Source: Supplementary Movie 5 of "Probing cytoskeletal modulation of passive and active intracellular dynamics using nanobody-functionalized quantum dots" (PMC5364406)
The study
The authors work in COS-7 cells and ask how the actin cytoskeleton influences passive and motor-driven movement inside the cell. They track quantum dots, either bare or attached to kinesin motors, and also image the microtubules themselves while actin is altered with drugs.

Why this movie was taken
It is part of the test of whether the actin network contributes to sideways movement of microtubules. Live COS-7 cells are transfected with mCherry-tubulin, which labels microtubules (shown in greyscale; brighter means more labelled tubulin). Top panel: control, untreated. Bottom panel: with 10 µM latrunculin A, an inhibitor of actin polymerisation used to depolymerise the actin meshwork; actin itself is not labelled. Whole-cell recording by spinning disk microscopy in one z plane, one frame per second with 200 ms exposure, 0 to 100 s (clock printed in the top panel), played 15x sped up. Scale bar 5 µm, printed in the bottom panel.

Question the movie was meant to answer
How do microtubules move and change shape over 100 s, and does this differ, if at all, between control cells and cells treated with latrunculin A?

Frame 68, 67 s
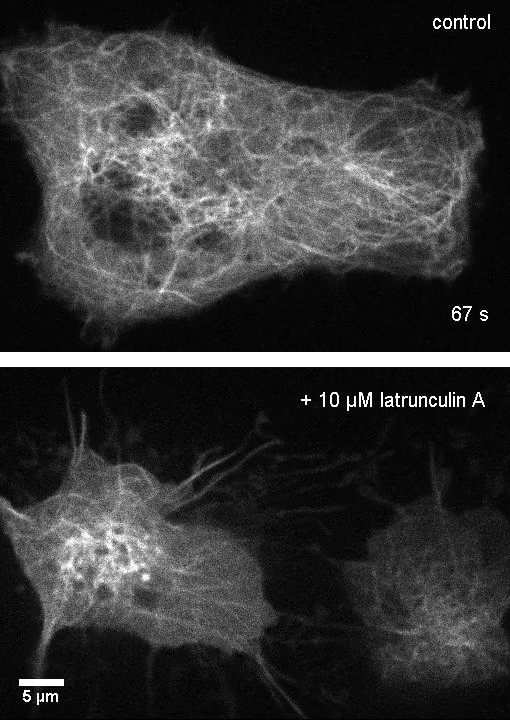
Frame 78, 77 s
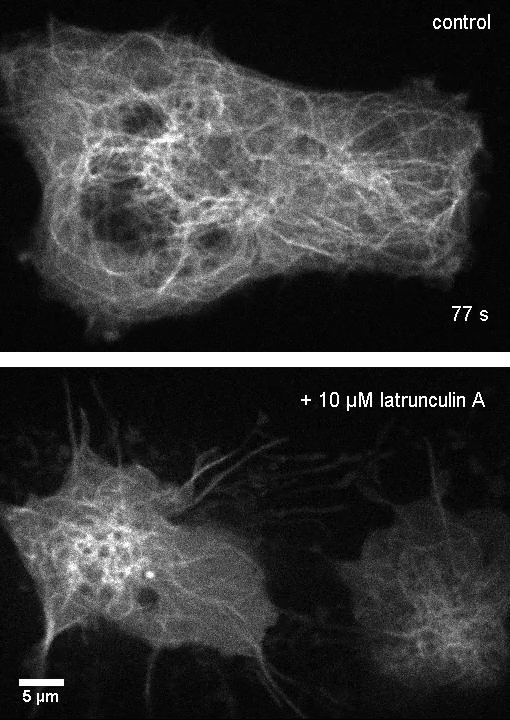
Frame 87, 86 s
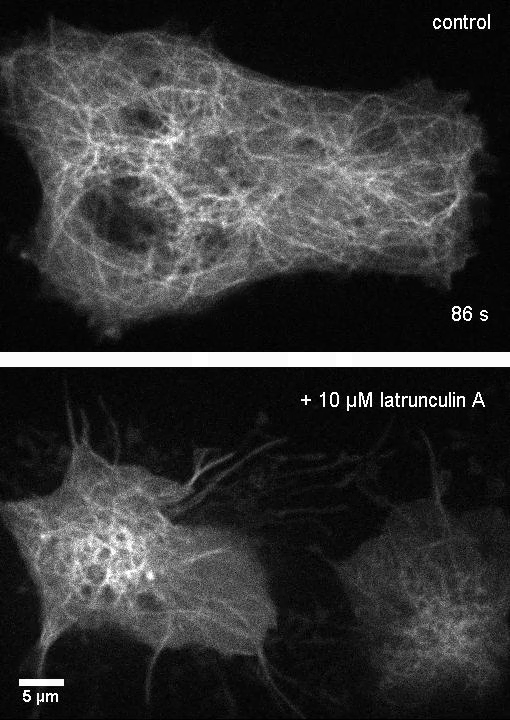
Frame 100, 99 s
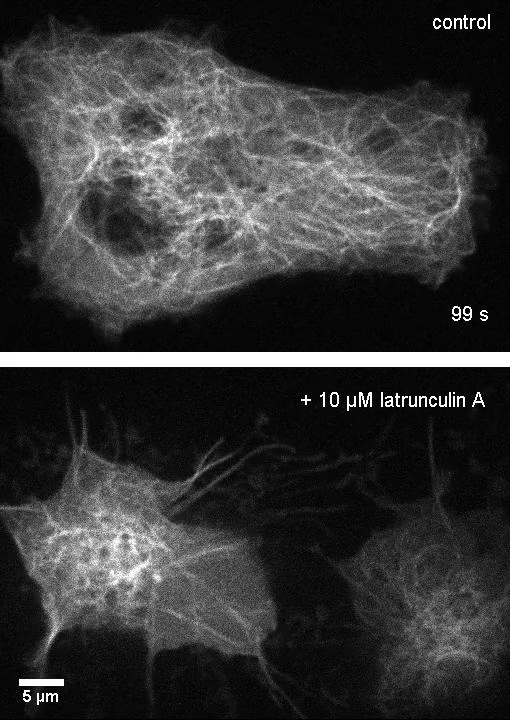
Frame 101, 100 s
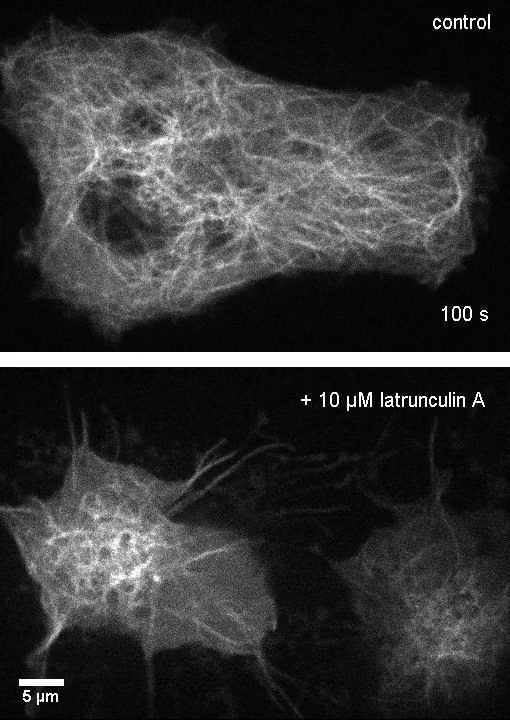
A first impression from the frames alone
A second star-shaped microtubule convergence point forms during the movie and persists. The frames show no distinct star here in the first half. From about 62-71 s strands begin to meet, by about 80 s they radiate in several directions, and the centre stays nearly in place to 100 s. It lies more than 10 µm from the knot in the narrow half, which was present from the start. Tip growth of a few tenths of a micrometre per second could not quickly build long radiating arms, so existing filaments were probably gathered, or moved into the plane. Motors clustering filament ends, crosslinking at an organelle, or a non-centrosomal nucleation site are all possible (inference). Two separate foci in one interphase cell, one of them assembled in tens of seconds, would suggest that the network can focus locally without a centrosome.

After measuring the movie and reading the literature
A star of microtubules sharpens near the nucleus
In one untreated cell, a loose meeting of microtubules at the edge of the perinuclear network sharpened over tens of seconds into a long-armed star, but a single optical plane without markers cannot say whether filaments were gathered or an existing centre came into view.

This is one event in one untreated COS-7 cell. The decisive tests for its cause, a z-stack and markers for polarity, centrosome and Golgi, cannot be run on a single plane of labelled tubulin.

Seen: strands by the small dark pocket begin to meet at about frames 57-64 and form a clear star by about 80, kept to the end. The centre brightens relative to its surroundings from 1.12 to 1.32, centred on frame 63, and in absolute terms while the surroundings dim. It lies 12.7 µm from the older knot. Judged by long arms, reaching 1.3-5.6 µm, it is the only one of 34 late peaks in the cell to match its own score and gain. The first reader's star is therefore real.

It is less sudden and less isolated than described. A looser convergence about 2 µm away was present at frames 21-60. At shorter radii 5 of 40 or 8 of 46 peaks, this one included, do as well, and two or four earlier foci vanish by as much: small foci come and go throughout the cell. With a free centre its gain ranks only 0.74, a weak spoke count is nearly flat, at least nine other sites brighten as much or more, and flow towards the point is ordinary.

How it sharpened is only partly seen. Two strands, chosen by eye, moved 1.0 and 1.8 µm towards the focus at about 0.05 µm/s, and spokes persist for tens of seconds, so some existing filaments shifted. Over the same interval the pocket and nuclear region darken, the cell-wide dark fraction rises and mean signal falls a few per cent with a steady outline. A small change of plane or cell height probably contributes (inference), although image correlation shows no jump and a nearby landmark stays.

The best account is sideways rearrangement of an existing network, sharpening a convergence that was loosely there. An unlabelled centre coming better into view is the main rival. Active gathering into a centre without a centrosome is allowed, not supported.

In the passages and figures examined, the paper uses this cell for lateral fluctuations away from this site and does not mention the star. Monkey kidney lines with two microtubule centres are known, in 8.7-21.3% of cells, and dynein moves microtubule segments towards transient pinning points within a minute. What remains new is the sharpening seen live, once.

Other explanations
1. An existing centre (centrosome or Golgi-associated) comes better into the plane. For: bright core, persistence, long arms unique in the cell, perinuclear place, plane-like changes at the same time; monkey kidney lines can have two centres. Against: no jump in image correlation, a nearby landmark stays, no marker. About 25%.
2. Motors or crosslinkers actively gather filaments into a new non-centrosomal focus. For: core brightening, two strands moving in, long-armed star unique at 12-50 px. Against: ordinary mean inward flow (percentile 26), earlier convergence, no polarity or motor data. About 10%.
3. New nucleation with outgrowth. Against: spokes already present and shifting. Tips were not tracked. About 4%.
4. Noise or display artefact. Against: coherent over tens of frames, saturation 0.12%, no splice seen. About 3%.

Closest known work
Nearest: PMC9782006 (opened by keyword): BS-C-1 and Vero, monkey kidney lines like COS-7, have two distinct microtubule centres, Golgi and centrosome, in 21.3% and 8.7% of cells. Same: two foci in one interphase cell. Differs: fixed labelled cells. Left as new: only the sharpening over tens of seconds in a live cell.
PMC6698575 (opened by keyword): 3T3 cells have 1-3 cytoplasmic non-centrosomal foci of microtubule growth. Differs: EB3 growth hot spots, mostly peripheral.
PMC4790857 (opened by keyword): dynein moves microtubule segments towards transient pinning points lasting under a minute. Same timescale and existing filaments; differs: bends of single filaments, no star.
PMC9307276 (opened by keyword): dynein clusters pericentriolar material and minus ends into one centre in engineered cells without centrioles.
PMC4074188 (opened by keyword): Cep192 loss shifts nucleation to other sites; background.
PMC7759381, PMC12516129: search hits, not opened; frog-egg extract asters.

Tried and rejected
Optical flow as proof of gathering: inward flow ordinary. Spoke counting: did not separate the known knot, so little weight. A sudden refocus: no dip in correlation. Saturation or bleaching: core brightens in absolute terms, 0.12% saturated. My earlier reading that the site is never exceptional: withdrawn in part, since at 12-50 px it is the only such peak (1 of 34), though not at 8-40 or 8-30 px. Latrunculin comparison: area too small. Movies 3 and 4: fields too small.

